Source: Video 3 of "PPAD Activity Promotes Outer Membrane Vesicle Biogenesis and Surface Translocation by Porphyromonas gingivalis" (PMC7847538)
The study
The authors ask whether PPAD, a secreted peptidylarginine deiminase that converts arginine to citrulline, has a role in how this anaerobic oral bacterium switches between surface-attached growth and movement along a surface. They compare fimbriated strain 381 with a mutant lacking the ppad gene.

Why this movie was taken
It is part of the time-lapse comparison of the two strains; this file shows only the mutant (label in frame: P. gingivalis 381 Delta ppad). A dot of cells on a coverslip was inverted onto 0.3% soft agar medium in a chamber slide and filmed where agar meets glass, inside an anaerobic chamber. Single panel, phase contrast, 100x objective, no fluorescent marker. The text cites this recording among those for about 48 to 96 h of incubation; its exact age is not stated. The printed clock appears to be minutes and seconds, running from 0 to about 52 s. The frame interval is not stated for this movie; the bar length is unlabelled.

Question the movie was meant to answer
How are cells without ppad arranged in the area around the inoculation site, and do they move or change during the recording?

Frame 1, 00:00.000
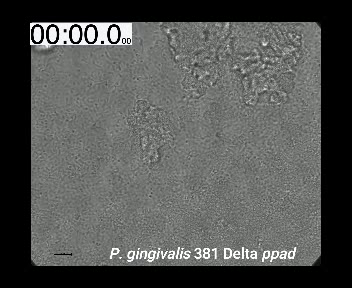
Porphyromonas gingivalis is a short, non-flagellated, anaerobic rod that lives in the gum pocket by sticking to surfaces and to its neighbours. FimA and Mfa1 fimbriae provide much of that adhesion. The type IX secretion system exports gingipains, proteases that cut after arginine or lysine, and PPAD, which converts exposed arginines, especially the C-terminal ones gingipains create, to citrulline. Removing PPAD leaves those arginines positively charged. In earlier biofilm work on strain 381, the mutant kept normal FimA and Mfa1 levels but held more gingipain-derived adhesin and made a lattice-like matrix [PMC6367333], so those adhesins may matter more here than fimbriae. The film asks whether cells without PPAD stay clustered or disperse and move.

Here the mutant is in two arrangements. Some cells are packed into two large, lumpy aggregates, which run out of the field and nearly meet at its edge, and a smaller island with a ragged but distinct border, as expected of cohesive, probably multilayered microcolonies. Around them the field is not empty: dark specks on a fine grain cover it. In a companion recording of this mutant, cells look like such specks while uncolonised agar is almost featureless, so many here are probably cells, although agar texture or focus could add grain. Whether these were shed, migrated or grew there cannot be told from one frame, nor can motility.

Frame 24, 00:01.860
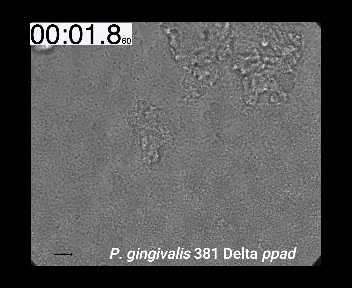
The mutant cells hold their arrangement over these roughly two seconds. All three aggregates keep the same borders and internal lumps, and no cells visibly leave or join them. The clearest specks outside, including the pair below the smallest aggregate and the short profiles beside it, also stay in place, with only faint flicker in the surrounding grain that does not add up to directed movement.

That stillness says something about attachment. A bacterium about a micrometre across, floating free in liquid, should jiggle by around its own length in this time, so any specks that are cells are probably stuck to the glass or pinned by the agar. Fimbriae could provide that hold, but this film cannot separate adhesion from physical confinement, or show whether the lack of PPAD matters. Nor does it rule out motility: surface spreading or growth slower than this would not show in two seconds.

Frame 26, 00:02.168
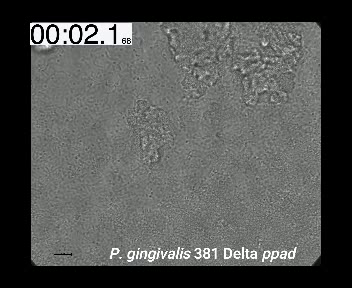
The mutant cells stay in place over this third of a second. The aggregates keep their ragged borders and internal lumps, as expected of cells bound together or held against the glass, and none visibly sheds or recruits cells. Some distinct profiles outside them, such as the small one between the aggregates, also hold position.

The faint grain between the aggregates changes across the whole field at once, with some specks fading and others sharpening. Cells gliding along the glass would trace paths, and none appear; the change is a refresh of the compressed video. Beneath it the pattern of specks is nearly the same before and after (correlation about 0.94 to 0.97 in the open field). Cells drifting freely should have begun to scramble that pattern wherever they were common, so most of the specks, and not only the clearest ones, are probably attached or pinned. A few faint, loosely held cells could still be hidden by the compression.

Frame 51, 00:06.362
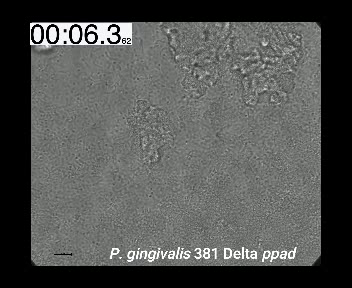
The mutant cells stay put for another four seconds. All three aggregates keep their outlines and internal lumps, with no fragments or single cells visibly leaving. The clearest profiles outside them, including the pair below the smallest aggregate and the one between the aggregates, also keep their places, which strengthens the case that those are attached or trapped.

The longer interval sets a limit on speed. *Flavobacterium johnsoniae*, a relative whose type IX secretion motor also drives gliding, averages about 1.7 micrometres per second on glass [PMC8986121], so a cell moving like that would have shifted several body lengths here if the clock shows real time. No resolvable mutant cell does. Surface spreading over hours could still be far slower, and growth would not show in seconds. The faint grain changes sharpness without any specks travelling, and its pattern largely matches the earlier one, so most of what makes the grain is also staying put.

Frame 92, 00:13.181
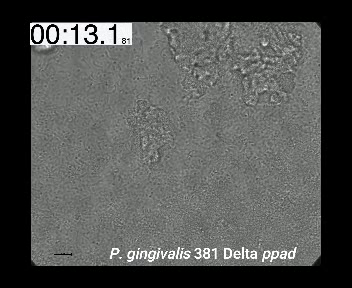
The mutant cells remain in place for about seven more seconds, the longest interval so far. All three aggregates keep their edges and internal lumps, and no cells visibly detach, join or rearrange inside them. The dark specks above the smallest aggregate also stay put, and the profile between the aggregates keeps both its place and nearly all its contrast.

Because the clusters hold together in a strain with no PPAD, citrullination by this enzyme is evidently not needed to keep them intact on this time scale. Fimbriae and matrix probably bind the cells, with the agar perhaps pressing them onto the glass. In other work, biofilm cells of this mutant were encased in an extensive protein-rich matrix that the parent lacked [PMC6367333], but no matrix is resolved here. Whether losing PPAD strengthens the hold needs the parent strain for comparison.

Over this longer window, a resolvable cell creeping by even a tenth of the scale bar's length should have moved noticeably. With the bar unlabelled, that cannot be turned into a firm speed, and spreading over hours remains untested.

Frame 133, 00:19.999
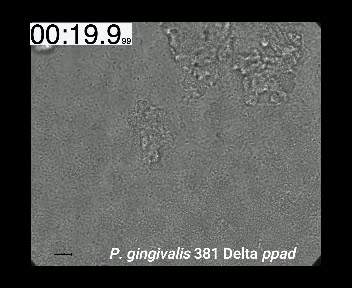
The mutant cells show no visible movement over another seven seconds, so the clusters have now held for about 20 seconds by the printed clock. The ragged margins are the most telling place to look, because edge cells have the fewest neighbours holding them and would probably be the first to loosen. The lobes at the lower ends of the two larger aggregates and the knob at the top of the smallest keep their shapes, with no cell visibly peeling away.

Outside the clusters, the pair of specks above the smallest aggregate keeps its spacing, while the surrounding grain only flickers. These specks could be anchored cells, but such complete stillness would also fit debris on the glass, so they are weak evidence for how single cells behave. Growth is not tested here either, since *P. gingivalis* takes hours to divide. Stillness alone also cannot distinguish firmly held living cells from inactive ones.

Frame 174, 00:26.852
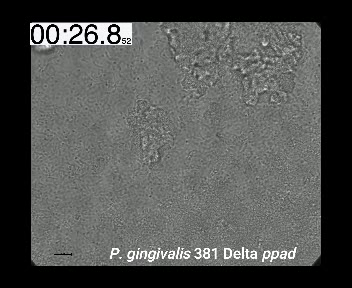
The mutant cells remain fixed for another seven seconds, with no sign of jerky steps or out-and-back excursions. The smallest aggregate keeps its knob and granular left margin throughout, and the clearest specks beyond that margin keep their spacing. The faint streak beside the specks above it also stays in place, flickering only slightly, with no sign of a cell leaving.

Known fimbrial biology fits a passive hold. In other work, FimA and Mfa1 fimbriae are built from lipoprotein precursors that gingipains cut after an arginine, an assembly route distinct from type IV pili [PMC3647041, PMC4789730], and no retraction motor like the one that drives twitching is known for them. They would therefore be expected to act more as tethers than as winches. PPAD need not act on the fimbriae themselves: in strain 381, neither FimA nor Mfa1 was found citrullinated, while the gingipains RgpA and Kgp were [PMC6367333]. Their adhesin domains, or proteins that fimbriae bind, are therefore likelier targets, but this film shows none of these molecules and cannot test that. Slow spreading remains open.

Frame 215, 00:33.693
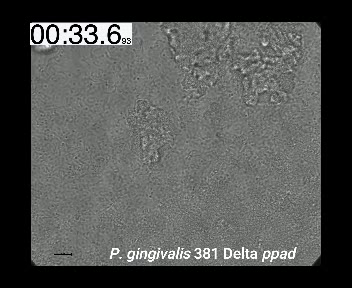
The mutant cells again show no visible movement over these seven seconds, either singly or as groups. The three aggregates keep the same spacing and orientation to one another, so none is sliding or turning as a raft. That also argues against liquid streaming between agar and glass strongly enough to shift them. The dark speck above the smallest aggregate and the pair beside it stay put, while the fainter grain fades and returns in place without any speck travelling.

The clusters therefore look like the product of earlier events rather than of assembly under way now. Fimbriated *P. gingivalis* is known to autoaggregate, so they may have begun as clumps in the inoculum, or cells may have divided and stayed attached during the long incubation. This film cannot separate those routes. Half a minute is also a tiny fraction of that incubation, so slow outward spreading by the mutant remains untested.

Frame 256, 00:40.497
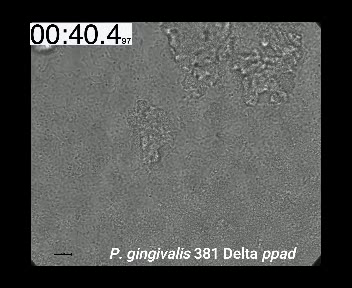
The mutant cells show no visible movement over these seven seconds either, so both the clusters and the clearest outlying specks have now held for about 40 seconds by the printed clock. The right margin of the smallest aggregate is the same at the end as at the start: no fragment appears beside it and its lumps stay in place, so its cells are not visibly loosening.

The two larger aggregates are separated by a tongue of open ground at their lower ends but joined by lumpy texture toward the edge of the field, so they may be lobes of one bigger mass rather than separate microcolonies. If so, they could be the edge of a cohesive growth, with the smallest aggregate an outlying island, about two and a half by three and a half lengths of the unlabelled bar. That island could have been deposited with the original dot, broken off, or grown from a few cells. In static biofilm assays, this mutant attached as punctate aggregates within two hours, in greater numbers than its parent [PMC6367333], which makes an early clump plausible. Each route would leave this same still arrangement, and only filming over hours could show which operates without PPAD.

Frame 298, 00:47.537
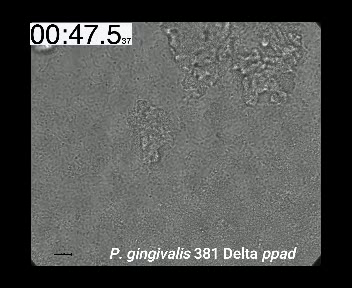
The mutant cells again hold their places over these seven seconds, even where there is room to move. Near the lower end of the aggregate farthest from the small island, a smooth, apparently cell-poor pocket lies between two lumpy knobs. Its edges stay sharp and no cell visibly crosses into it. Inside, its texture is about as fine as the open field outside, so it is probably a bay of the same ground partly enclosed by the aggregate. Mobile or loosely held cells at that edge could have begun to fill the gap, so its persistence fits cells bound to their neighbours or pressed against the glass, although a film of cells too thin to resolve could already occupy it.

The specks above the smallest aggregate also keep their spacing, while the fainter grain flickers without travelling.

The safest reading is no resolvable displacement in about 47 seconds of printed time, which leaves slow, hours-long spreading by cells without PPAD untested.

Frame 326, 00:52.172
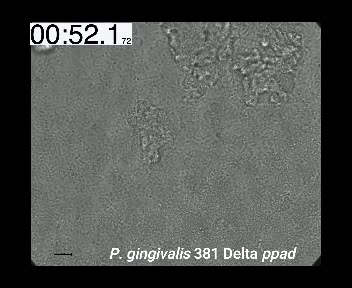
The mutant cells are still arranged as they began, in compact clusters with no resolvable movement over these last four to five seconds or the 52 seconds of printed time. The aggregates keep their margins and internal lumps. Above the smallest one, two specks and the faint streak joining them also stay in place. Across the whole field, no patch shifts relative to the rest by as much as about one eighteenth of the scale bar, whereas cells in a companion recording of the parent strain rearrange widely within a minute.

For cells without PPAD, the film therefore shows cohesion and no visible outward stream. That would fit a surface-attached state. The recording's legend places these clusters in a hydrated area, where unattached cells would be expected to jiggle, so attachment is perhaps likelier than mere trapping. Earlier biofilm work suggests a route: without PPAD, more gingipain-derived adhesin stays in the biofilm, with no rise in fimbriae [PMC6367333]. The stillness fits equally well with clumps that formed in the inoculum, pressure from the agar, or cells that have stopped growing. Filming the parent strain at the same age, and both strains over hours, would separate an effect of PPAD on spreading from these alternatives.

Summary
*Porphyromonas gingivalis* lives by holding on. In other work, FimA and Mfa1 fimbriae bind it to surfaces and neighbours, while the type IX secretion system exports gingipains, which cut after arginine or lysine, and PPAD, which citrullinates exposed arginine ends. In strain 381, loss of PPAD left fimbrial levels and growth rate unchanged but gave biofilms with more gingipain-derived adhesin and a lattice-like matrix [PMC6367333]. The film shows none of these molecules.

At 00:00 the mutant cells already form compact, lumpy aggregates: two larger ones, perhaps lobes of one mass, and a smaller island. Specks and fine grain cover the field around them; many are probably single cells or small groups, although some could be debris or agar texture. From 00:00 to 00:52 the aggregates keep their margins, internal lumps and spacing, and no cell visibly leaves, joins or crosses open ground. The clearest specks stay in place. The grain changes abruptly at each refresh of the compressed video, but its underlying pattern largely persists. The clusters therefore formed before filming, and adhesion, agar pressure or inactivity could each keep them still. After 00:52.172 the clock runs on to 01:00 over an identical picture, so those last seconds add no evidence.

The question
The movie answers this partly. On arrangement it is fairly clear: cells without PPAD sit in dense aggregates with ragged but distinct borders, and scattered probable cells lie around them (00:00 onward). The authors' legend calls these scattered biofilms in the hydrated area, formed much earlier than by the parent. On movement, it shows no resolvable displacement or rearrangement over 52 seconds of printed time; comparing 00:00, 00:19.999, 00:40.497 and 00:52.172 shows this best. No patch of the field shifted by as much as about one eighteenth of the unlabelled bar, while most patches changed place in a companion recording of moving parent cells. Most of the faint grain is also static, but small jiggles or a few faint moving cells could be missed. Slow spreading or growth over hours is untested: in two companion recordings described as slow, sub-diffusive motility, most of the field also stayed put for a minute. With no parent strain here, the film cannot attribute either the clustering or the stillness to loss of PPAD, or show which strain formed biofilms earlier.

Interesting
First, a smooth pocket persists between two knobs at the lower end of one large aggregate (00:00 to 00:52). Its texture resembles the open field, so it is probably a bay of the same ground, but matrix or a thin cell layer could fill it. I am confident it persists, but unsure what it contains. Membrane and matrix stains with confocal sections would tell.

Second, the small island has finer, lower-contrast lumps than the larger aggregates. It may be thinner or younger, a fragment, or simply at a different focus. Confidence is low. Focus stacks would compare thickness, and mixing differently labelled cells at inoculation would show whether islands grow from few founders or from clumps: single-label patches would favour local growth.

Third, the clearest outlying specks show no visible jiggle, so any that are cells are probably attached or pinned; if the area is hydrated, attachment is perhaps likelier. I am fairly sure of the stillness, but not that they are cells. A DNA stain would identify cells, and inert beads and adhesin-deficient or fimbria-deficient mutants under the same agar would help separate confinement from adhesion.

